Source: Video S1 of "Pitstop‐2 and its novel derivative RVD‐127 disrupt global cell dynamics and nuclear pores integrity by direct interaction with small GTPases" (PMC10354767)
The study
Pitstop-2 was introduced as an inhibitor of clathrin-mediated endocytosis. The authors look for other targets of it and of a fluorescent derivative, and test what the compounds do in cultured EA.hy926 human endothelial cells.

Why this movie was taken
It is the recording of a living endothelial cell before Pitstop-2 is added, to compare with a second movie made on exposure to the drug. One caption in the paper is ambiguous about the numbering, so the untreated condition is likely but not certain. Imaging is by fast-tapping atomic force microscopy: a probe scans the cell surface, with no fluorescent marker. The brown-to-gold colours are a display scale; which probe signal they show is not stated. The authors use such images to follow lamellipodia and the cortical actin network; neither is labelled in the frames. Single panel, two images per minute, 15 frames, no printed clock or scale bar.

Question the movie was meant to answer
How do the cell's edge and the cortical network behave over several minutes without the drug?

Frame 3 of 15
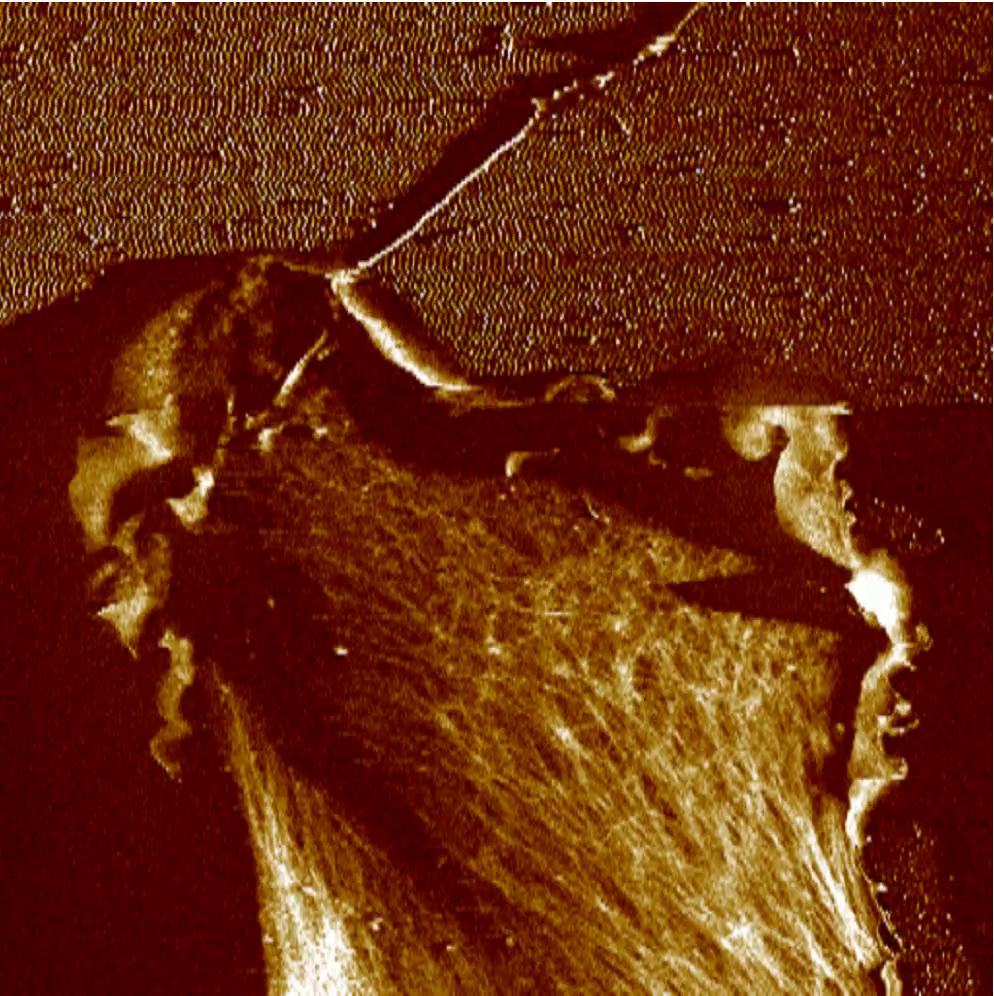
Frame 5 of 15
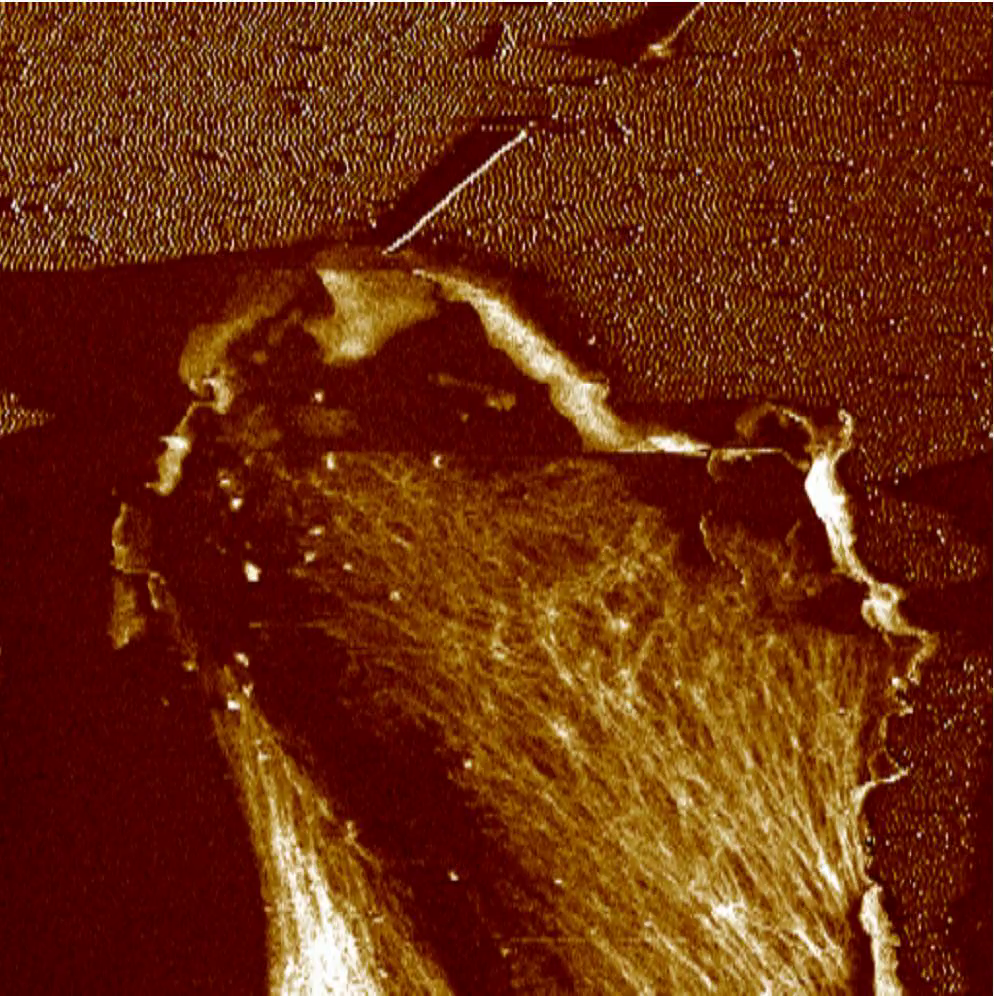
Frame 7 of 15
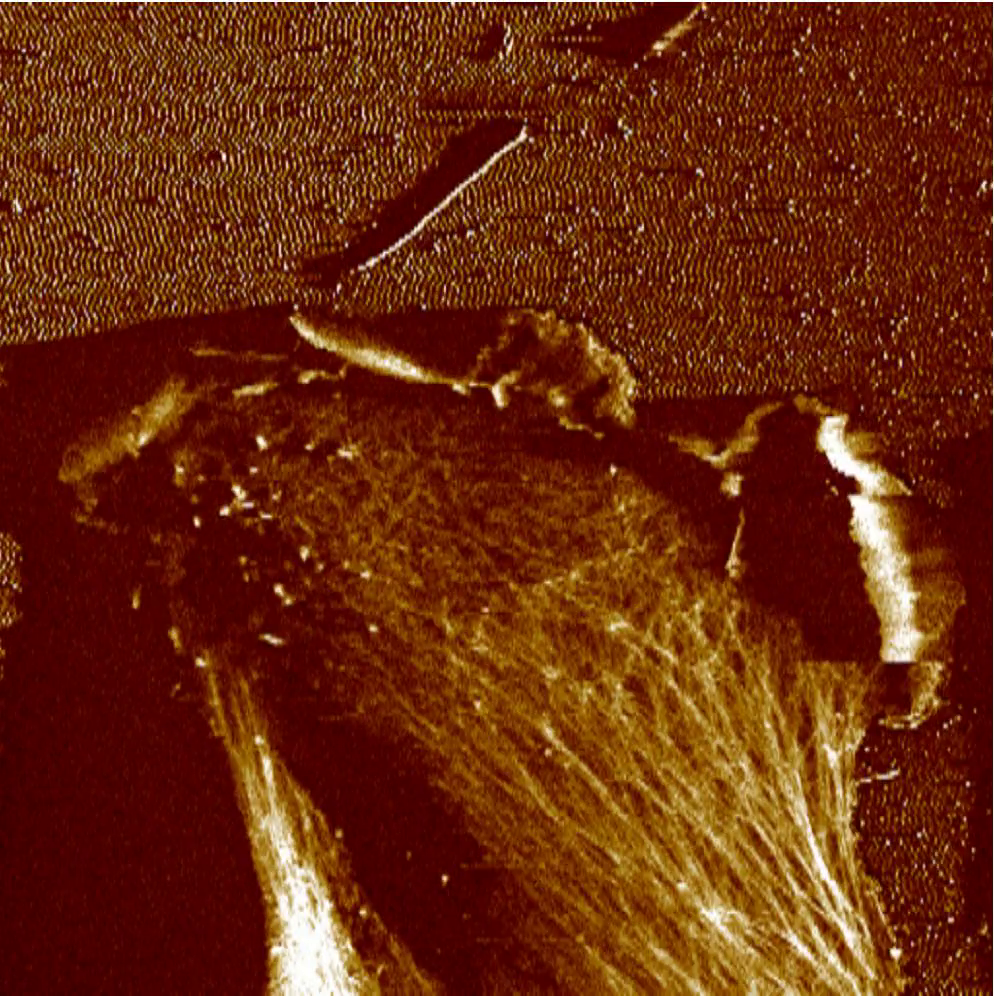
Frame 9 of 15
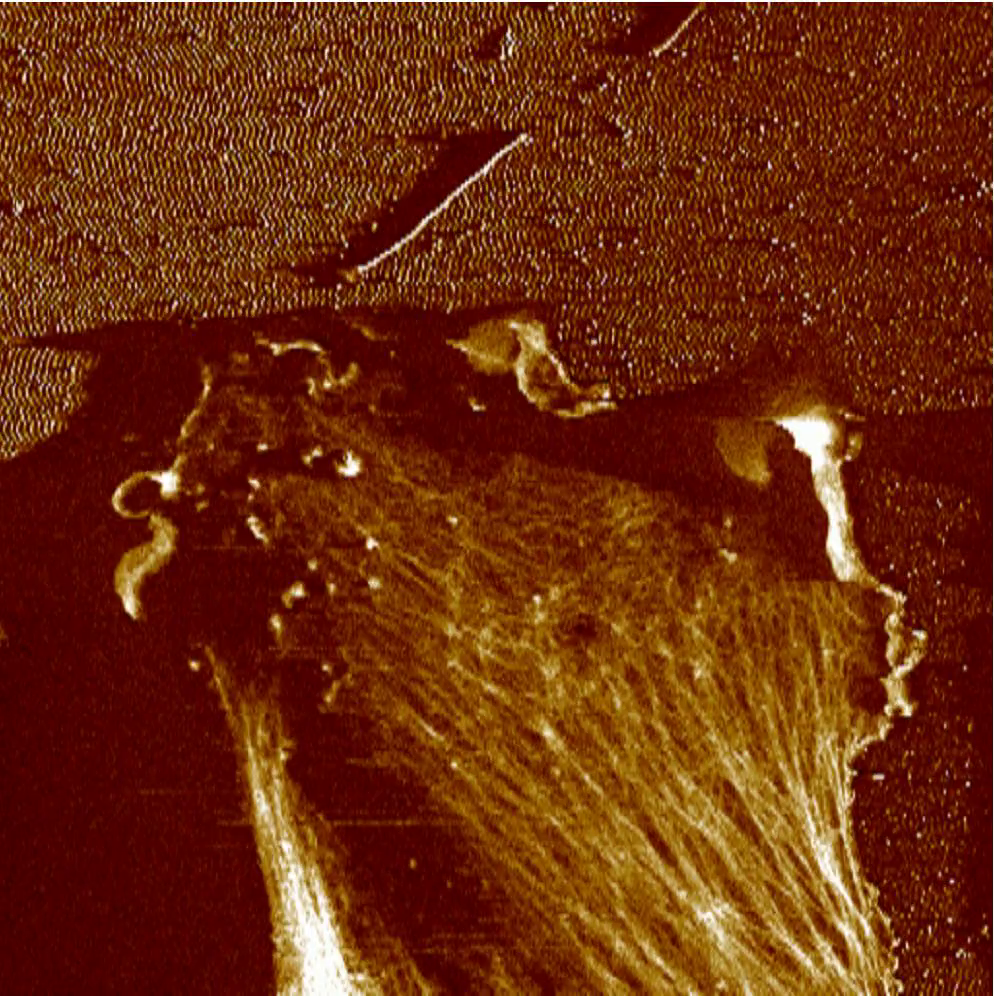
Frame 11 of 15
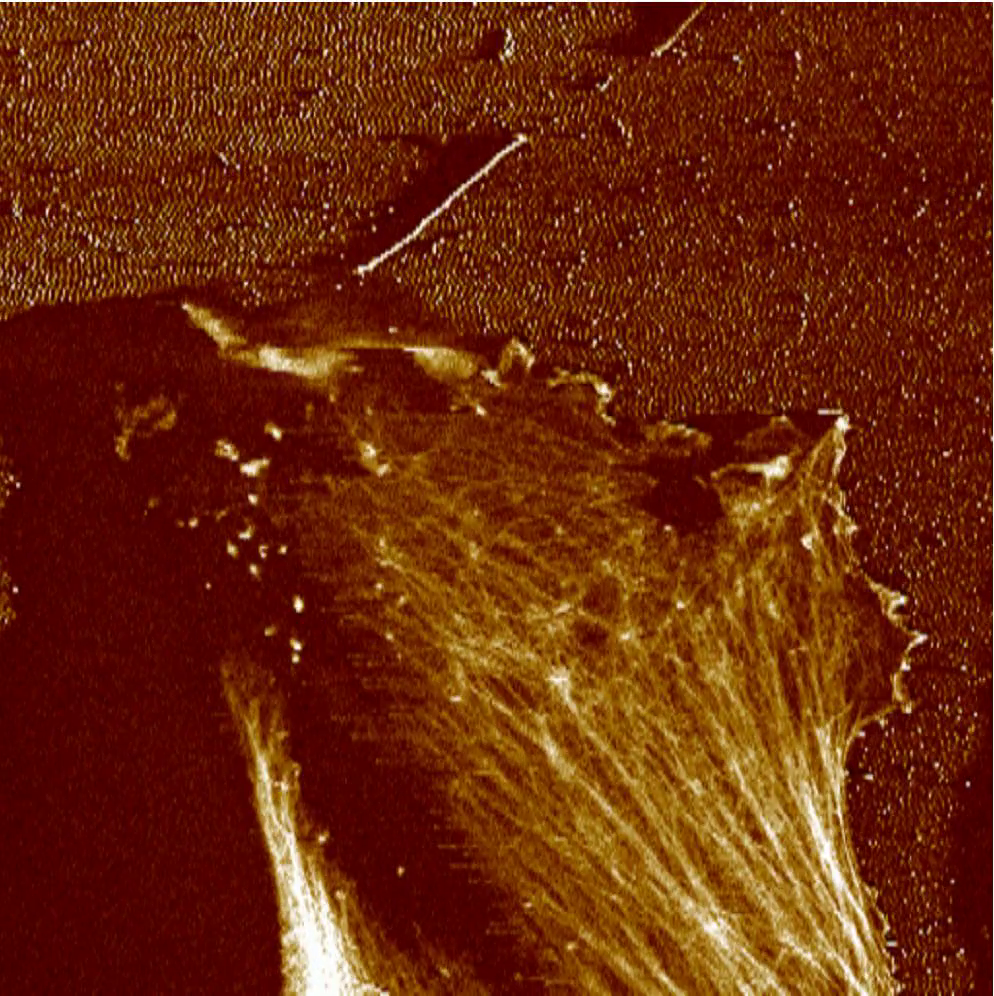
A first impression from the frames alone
A transient population of small bright bodies appears where ruffles collapsed, then lines up toward the bundle tip and thins out. Seen: few such dots are present in frames 1 to 3. From frames 4 and 5 many compact dots and short rods occupy this zone. They are abundant in frames 6 to 9, form a loose file leading toward the bundle tip in frames 11 and 12, and are scarce by frames 13 to 15. They follow repeated collapse of large folds at the same corner. Established: ruffles can leave microvillus-like stubs or close into macropinosomes, and surface features can ride cortical flow. Inference: these may be ruffle remnants or microvilli carried rearward and resorbed, or possibly sites of ruffle-driven uptake. The last would matter in a study of an endocytosis inhibitor. Single dots cannot be followed reliably at two images per minute.

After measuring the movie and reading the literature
Small bright dots where a cell's folds recede
In one recording of one living endothelial cell, the surface near a ruffling corner carried about twice as many tiny bright bodies for a few minutes, and their pattern shifted slowly away from the cell edge; they are most likely small fold leftovers or short finger-like protrusions, but what they are and where they come from was not tested.

First, what is missing. Whether the bodies are raised, contain actin, or take up fluid cannot be tested here: there is no reverse scan, force series, label or verified height channel. The evidence is one cell, one movie and one episode. The tests I could run for birth from collapsing folds mostly failed: spots lie closer to the previous folds than chance in 1 of 13 frame pairs, marginally in a second, and fold loss does not predict dot gain (rho 0.04).

What is seen is narrower. Small bright bodies near the ruffling corner go from 6-7 in frames 1-3 to 10-12 in frames 4-6, 15-16 in frames 7-12 and 7-9 in frames 13-15. The pattern holds at three thresholds and after correcting for area covered by folds. A neighbouring dark area gives one spot in fifteen frames. The bodies span about three native scan lines. Spots over the mesh rise and fall too, so the change is not unique to the corner.

The dot pattern also shifts, on average, about 6 px rearward and 6 px sideways per frame, beyond a far-frame null, in all 9 leave-one-out means and 4 of 4 sub-areas; but only 5 of 9 single steps clearly show it, and the two-frame shift is not doubled. The scratch stays fixed. In the drug movie of the same field the mean shift is zero, although 2 of 10 steps deviate, and drug, time and contrast are confounded. With an assumed 10 um bar, the speed is 9-18 nm/s depending on which of the paper's conflicting time scales is right; published membrane flow in HeLa is 14.7 nm/s.

Progressive lining-up is not confirmed: the cloud is elongated nearly throughout, and the flow covers about a third of the distance to the bundle tip.

The best explanation, at about 60%, is short dorsal protrusions or compact ruffle remnants carried by ordinary retrograde flow. Two sequences seen by eye, in frames 3-4 and 10-11, suggest folds breaking up. Probe artefact, actin foci under the membrane and uptake sites share the rest; uptake has no direct support.

The nearest paper I opened shows Rac1-driven ruffles collapsing to bright compact structures that can unfurl (PMC8042924). Figure 3a of the source paper shows the dots without comment; its other figures that I opened (1, 4, 5) and Appendix S1 do not address them. What is left as new is small: one AFM example of a known kind.

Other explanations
These split the remaining 40%.
1) Tip-sample artefact, probe-bent folds, debris or contrast change (about 15%). For: soft cell, horizontal streaks by some dots, uncertain signal channel (flat glass looks brighter than thin lamella), mesh spots changing in parallel. Against: multi-line bodies, shift not along the scan axis, empty control area, fixed scratch.
2) Cortical actin foci or network nodes felt through the membrane (about 15%). For: phalloidin puncta in Figure 3d, DMSO; mesh spots correlate. Against: rise concentrated near the ruffling corner, fold-like brightness, no correlative image.
3) Uptake sites: closing ruffles or caps (about 10%). For: curved and ring-like forms in frames 9-12; cap closure published. Against: no enclosure, sinking or cargo seen; published AFM pit lifetimes are about 30 s or less, at or below the frame interval.
Within the 60%, independent microvilli and fold remnants cannot be separated; the failed parentage test favours the former, the two sequences seen by eye the latter.

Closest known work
Nearest: PMC8042924 (opened), Rac1-driven dorsal ruffles collapse onto very bright compact structures and can unfurl again. Same: compact structures after fold loss. Differs: optogenetic RPE1 cells, light-sheet. LEFT AS NEW: only an AFM view, in one endothelial cell, of a transient dot population with a mean rearward shift.
PMC4348644 (opened): high-speed AFM of ruffles, pits, caps, 14.7 nm/s retrograde membrane flow in HeLa. Similar speed; no such dot population in the passages read.
PMC3544149 (opened; review citing Gorelik 2003): microvilli form ridges or break into small isolated structures in live SICM. Renal epithelium; no ruffle link.
PMC7961864 (opened): bright features about 1 x 0.8 um read as ruffles by SICM in osteoblasts; 68 min per image.
PMC13200699 (opened): microvilli grow from clathrin-coated pits in epithelial cells; bears on uptake rival only.
PMC8355319 (not opened; abstract): macropinosomes from ruffles.

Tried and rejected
Drift: about 6 px over the movie, smooth, corrected. Noise: 1 spot in 15 frames of the control area. Hiding by folds: 0-8% of the zone, density unchanged in pattern. Chance shift: far-frame null, leave-one-out and sub-areas. Nearest-neighbour linking: +4.6,+3.5 px/frame, but the null linked 84/180 against 72/110 and also drifted weakly (+1.9,+1.2), so individual tracks not trusted. Fold-to-dot parentage, fold loss against dot gain, and progressive alignment: against or at chance. Mesh flow: signs vary, mean near zero. Lag 2 shift not doubled. A check returned nothing; replaced by a check.

